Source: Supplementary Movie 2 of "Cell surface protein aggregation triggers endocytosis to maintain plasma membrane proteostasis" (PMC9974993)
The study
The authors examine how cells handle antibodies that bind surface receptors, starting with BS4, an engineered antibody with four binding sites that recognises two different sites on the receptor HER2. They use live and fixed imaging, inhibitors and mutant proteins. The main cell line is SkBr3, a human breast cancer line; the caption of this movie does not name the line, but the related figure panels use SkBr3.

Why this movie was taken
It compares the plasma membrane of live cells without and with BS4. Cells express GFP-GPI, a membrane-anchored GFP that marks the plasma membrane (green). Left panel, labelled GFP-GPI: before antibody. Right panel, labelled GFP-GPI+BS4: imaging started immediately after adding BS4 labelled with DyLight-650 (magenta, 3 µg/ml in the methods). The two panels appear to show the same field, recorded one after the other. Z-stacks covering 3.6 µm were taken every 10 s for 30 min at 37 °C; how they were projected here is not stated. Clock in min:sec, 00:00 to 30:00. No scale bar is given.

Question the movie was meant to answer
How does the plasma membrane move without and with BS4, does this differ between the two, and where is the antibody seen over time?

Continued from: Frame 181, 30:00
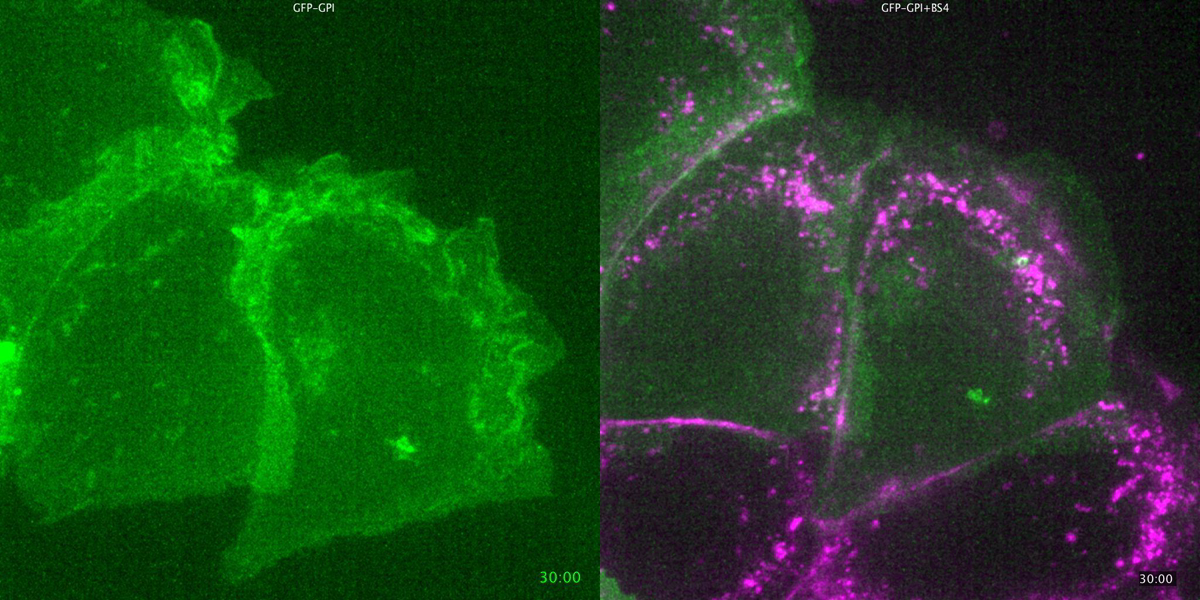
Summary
These HER2-bearing cancer cells, probably SkBr3, continually push out thin lamellae, which lift, fold and collapse; actin assembly and rearward flow probably drive this. Without BS4, GFP-GPI shows repeated cycles in the right-hand cell: folds gave way to a broad lamella by 13:40, folded again by 17:30, made a smooth sheet at 25:10, and were a pointed, folded edge at 30:00.

With BS4, antibody appeared by about 01:10 while a broad lamella was folding back, and it was swept inward with that lamella, gathering into a belt behind the rim by 03:20 to 06:00. The pattern flowed inward at about 0.4 µm per minute up to 06:00, slowed by 10:00 and then stopped, while clumps became rounder, better separated puncta. Dense HER2 in ruffles and four-armed crosslinking probably help. Lamellae kept cycling beyond the belt and stayed poor in BS4: the rim collapsed by 03:20, was broad at 09:50 to 13:20, retracted by 16:00, spread until about 24:00, retracted by 27:30 and was spreading again at 30:00. Crosslinked HER2 thus seems to be swept behind newly made membrane and to coalesce there, perhaps partly inside vesicles.

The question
Membrane movement is the same in kind without and with BS4: lamellae protrude, fold and retract at the same margins in both, so BS4 is neither needed for the movement nor stops it. The authors' caption concludes that BS4 does not alter it. In this field the tempo does differ. The right-hand cell's upper edge moves about 1.1 µm per minute before antibody and in the first three minutes with BS4, then about 0.7, with slower swings of roughly 11 minutes. This is one field, recorded in order, with GFP-GPI fading and extra light exposure, so the slowing cannot be assigned to BS4.

BS4 location is clearer: first in folding, ruffle-rich zones (03:20 to 06:00), then in puncta behind the rim (from about 10:00), with smooth label along quiet borders. Whether puncta are internal cannot be told here, since surface and internal BS4 look alike; another of the authors' movies, of BS4 alone, shows ring-shaped BS4 structures near the membrane, which they identify as endocytic vesicles.

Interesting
First, BS4 moves inward and clusters where cells ruffle but stays mostly smooth along concave borders, including in cells without GFP-GPI. The inward sweep is seen directly; whether actin flow, dense HER2 or crosslinking dominates is not. Inhibiting Arp2/3 or Rac, and comparing BS4 with a monovalent fragment, would test this.

Second, GFP-GPI and BS4 coincide most at about 02:00, when both mark folds; overlap roughly halves by 06:00 and then stays low, apart from one persistent spot. Crosslinked HER2 may be sorted away from GPI-anchored proteins, but flattened folds, or acidified vesicles that quench GFP (PMC6032295), could look the same. Confidence is low. Acid-stripping surface BS4, with an acid-stable membrane marker and endosome markers, would help.

Third, a GFP-GPI compartment lights up within 10 seconds at 12:10, before antibody, deep in the right-hand cell, and becomes a cluster of small rings. Its probable counterpart stays free of BS4 above its surroundings to 30:00. An acidic compartment losing its acidity, or one moving into view, fits better than a closing ruffle. Confidence is high in the sudden onset, low on cause. A pH-insensitive marker beside GFP-GPI, with LAMP1, would test this.

